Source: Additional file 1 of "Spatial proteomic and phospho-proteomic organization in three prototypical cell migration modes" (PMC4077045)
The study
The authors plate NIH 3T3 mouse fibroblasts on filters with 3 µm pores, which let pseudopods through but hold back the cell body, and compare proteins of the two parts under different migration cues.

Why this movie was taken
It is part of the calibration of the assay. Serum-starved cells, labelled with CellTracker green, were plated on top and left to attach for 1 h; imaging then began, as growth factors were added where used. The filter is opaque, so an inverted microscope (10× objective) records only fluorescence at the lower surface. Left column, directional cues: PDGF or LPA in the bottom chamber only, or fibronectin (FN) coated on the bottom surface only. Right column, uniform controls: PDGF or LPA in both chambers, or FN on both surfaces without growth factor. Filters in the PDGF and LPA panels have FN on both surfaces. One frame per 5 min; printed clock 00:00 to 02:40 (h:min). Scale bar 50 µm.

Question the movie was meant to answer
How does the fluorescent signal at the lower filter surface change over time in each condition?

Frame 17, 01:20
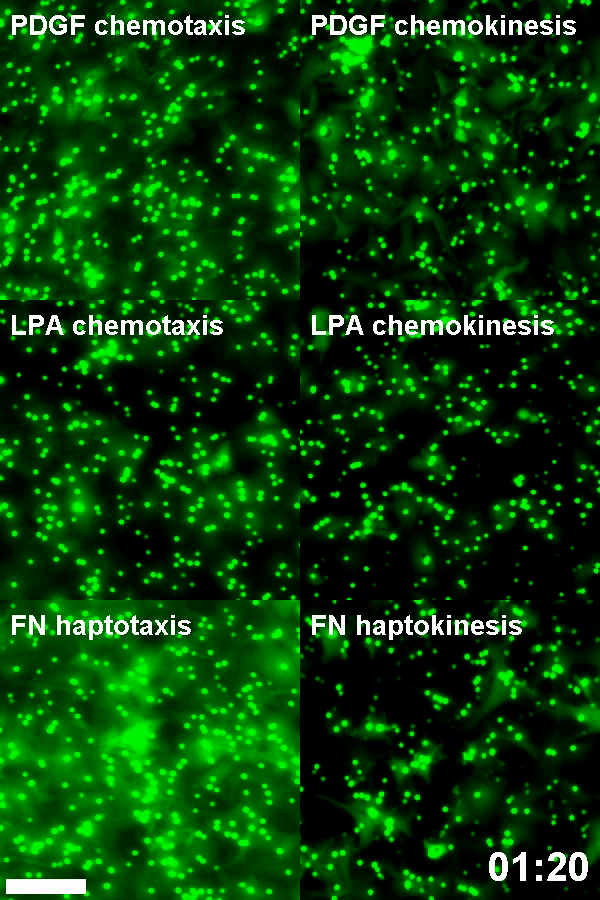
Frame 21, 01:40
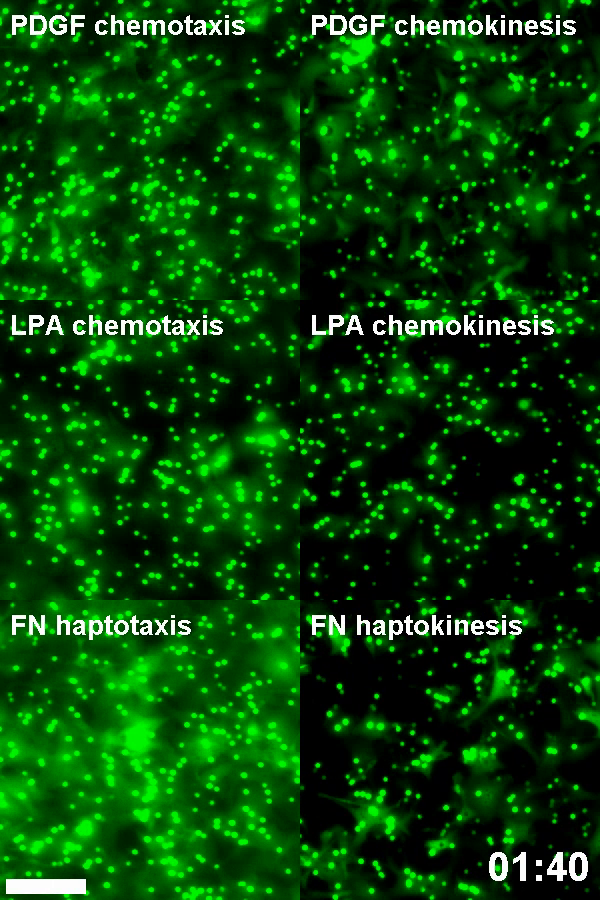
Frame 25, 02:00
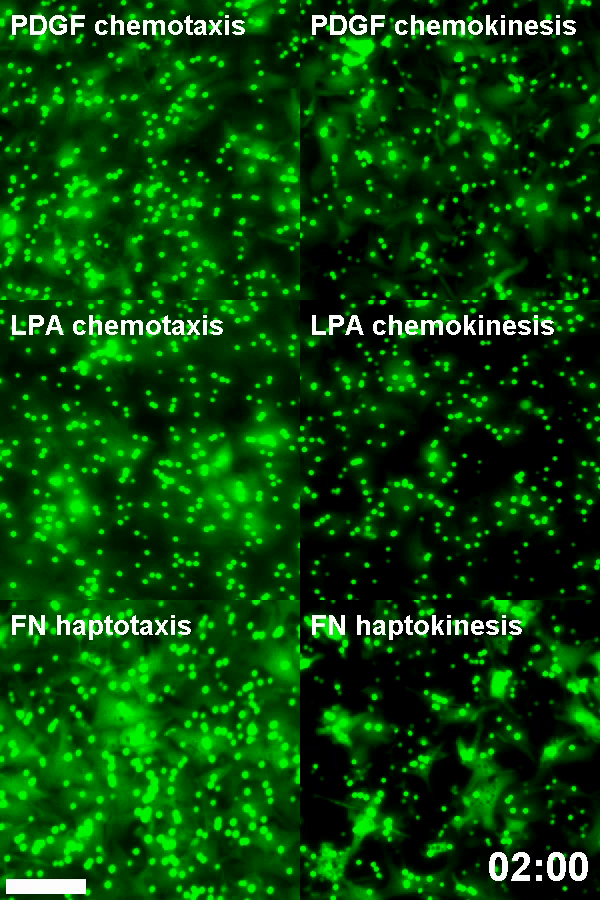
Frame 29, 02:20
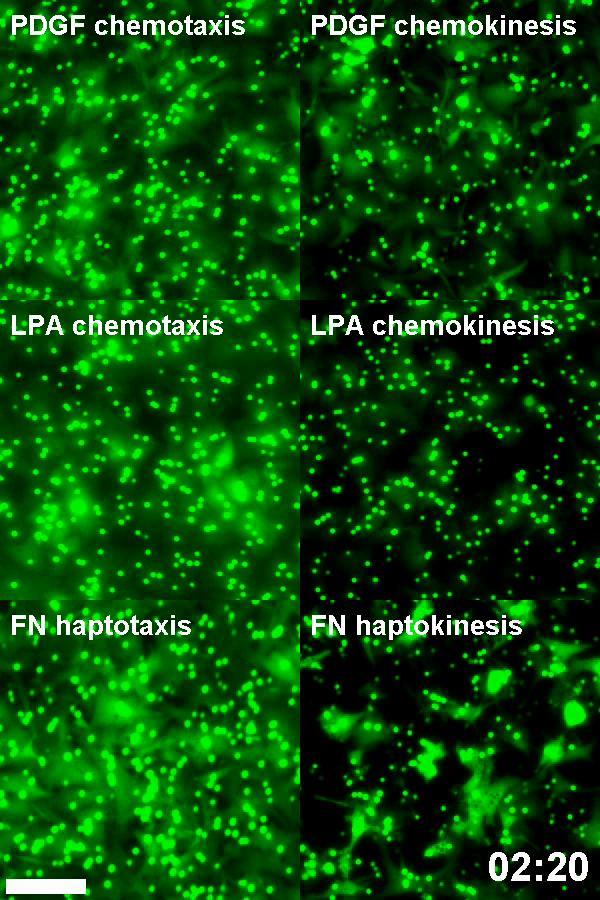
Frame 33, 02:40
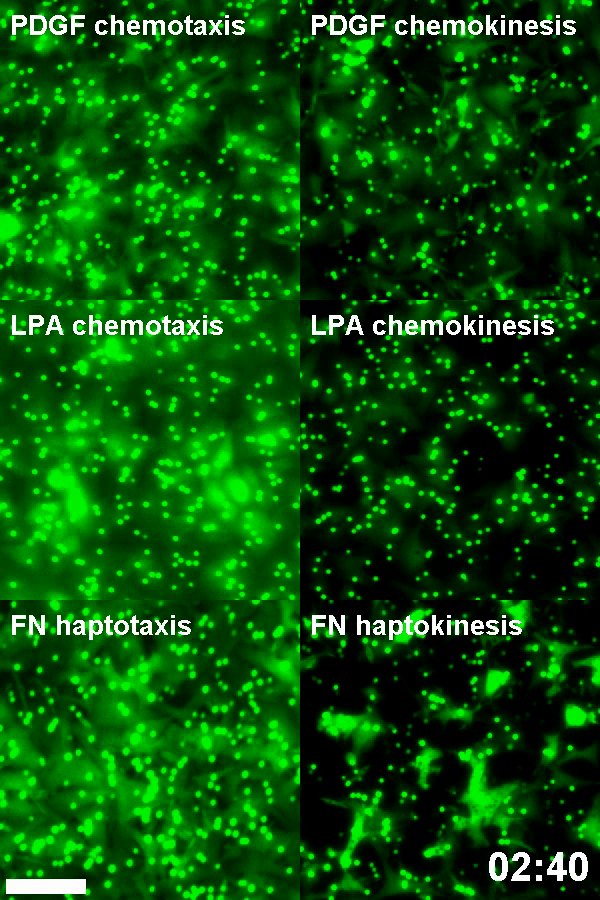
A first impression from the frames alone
A spread underside protrusion condenses within about 15 min into a bright rounded body of roughly cell-body size. Seen: a broad, bright protrusion at 02:00 becomes an elongated body at 02:05-02:10. By 02:15 it is a smooth, compact mass about 15 µm across (estimated from the scale bar). It turns blockier but does not respread by 02:40. Established: 3 µm pores are meant to hold back cell bodies, and a rounded fibroblast is about this size. Inference: the mass could be a cell body that has squeezed through, a lamella collapsing after its adhesions released, or a rounding or dying cell. Passage would matter because it would contaminate the pseudopod fraction, and here it would occur without growth factor within 3 h.

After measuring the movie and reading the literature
Compact bright bodies form under the filter
About two hours into filming, cell extensions under a porous filter turned within 10-15 minutes into bright lumps up to about 15 µm wide, but with no nuclear marker the movie cannot show whether cell bodies came through or extensions only contracted and filled.

What is missing comes first: nothing in this movie marks the nucleus or shows the top of the filter, so the cause of the lump cannot be tested here.

The lump itself is real. Fibroblasts sit on a filter whose 3 µm pores should let extensions through and hold the cell body. With fibronectin on both faces and no growth factor, a dim lamella at the right image edge brightens at 02:00, is elongated at 02:05, and by 02:15 is a compact body about 15 µm across that lasts to the end. Focus and gain were stable. The display is clipped at both ends and the object touched the image edge, so neither its inside nor its total content can be read.

It is one of seven sites in this single field that reach about 8 µm inscribed width; three of the seven have lost it by the last frame. Compact bright area rises almost fourfold from 01:50 to 02:05. LPA chemokinesis shows none; in the hazier panels absence is uncertain.

Simple bunching fits only one of four bodies followed: its local signal stays about constant. In the other three, including the target, signal rises, and in one it nearly doubles in five minutes without loss from the surroundings. Either cytoplasm arrived through the filter, or thin lamellae were hidden by the black clip. One body shrank back within 45 min, which argues against completed passage there. The bodies showed no preference for pores once compared with other lamella-covered places. Pores near the target darkened, as if the upper cell had left, but this holds for one of four bodies, was chosen after seeing the data, and would also follow if the cell withdrew other extensions. I therefore put contraction with influx at 42%, cell-body passage at 33%, entry from outside the field or overlap 13%, and death or detachment 12%.

The paper prints these bodies without comment and speaks of protrusion and retraction. Its claim that cell bodies cannot squeeze through rests on cells fixed one hour after stimulation, an hour before the bodies appear. The contamination worry does not follow: fractions were also taken at one hour, and haptokinesis was not among the proteomes. Passage through 3 µm filters at long times is already documented with stained nuclei in another cell line. What remains is the timing and appearance in one field, a modest observation that a nuclear dye at two to three hours would settle.

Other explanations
(1) Partial or full cell-body passage, about 33%. For: size; persistence of the target for 30 min; arrival of signal in 3 of 4 bodies; pores 8-20 µm from the target fade to 0.38 of their earlier brightness (5 pores; 0.017 of random sites do so, chosen after the fact). Against: same test not significant for B2 (0.79, 11 pores, 0.14) and absent for B3 and B4 (1.03, 1.02; 3 and 2 pores), so 1 of 4 supports it; 3 of 7 sites lose compactness; withdrawal of a cell's other protrusions would also darken pores. The paper's DAPI result does not test it: fixation was one hour after stimulation, equal to clock 01:00. (2) Rounding, dying or detaching cell, about 12%. For: small pieces (5-28 µm²) shift near the target at f30-33. Against: body stays put and extends again at f33; no viability marker. (3) A protrusion or already migrated cell sliding in from beyond the right edge, or overlap, about 13%; it touched the edge until f25, and this cannot be excluded. Focus or gain: rejected.

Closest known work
Nearest: PMC8065254 (opened in passages), protocol for 3 µm filters, MDA-MB231 on collagen: some nuclei appear below, especially after long times (8 h example), and cells may have migrated through; advises DAPI checks. Same: pore size, passage concern. Differs: cell type, coating, time, nuclei stained. PMC4077045 (source, opened): same movie, protrusion/retraction reported, bodies not mentioned. PMC6627020 (opened in passages): HT1080 nuclei round abruptly with acceleration on leaving confining pores; differs in cells, matrix and nuclear imaging. Other search hits seen only as title and opening. Left as new: only the timing and appearance of compact underside bodies in one NIH 3T3 haptokinesis field.

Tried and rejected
Focus or gain step: rejected. Bodies centred on feeder pores: disappears when compared with lamella-covered points, p 0.20; dropped as evidence. Neighbouring protrusions as the source of B3's signal: not supported. Pore dimming as a passage test: 1 of 4, post hoc, not discriminating. Mass conservation for the target: unusable, clipping and image edge. Fixed-threshold comparison of panels: confounded by haze.

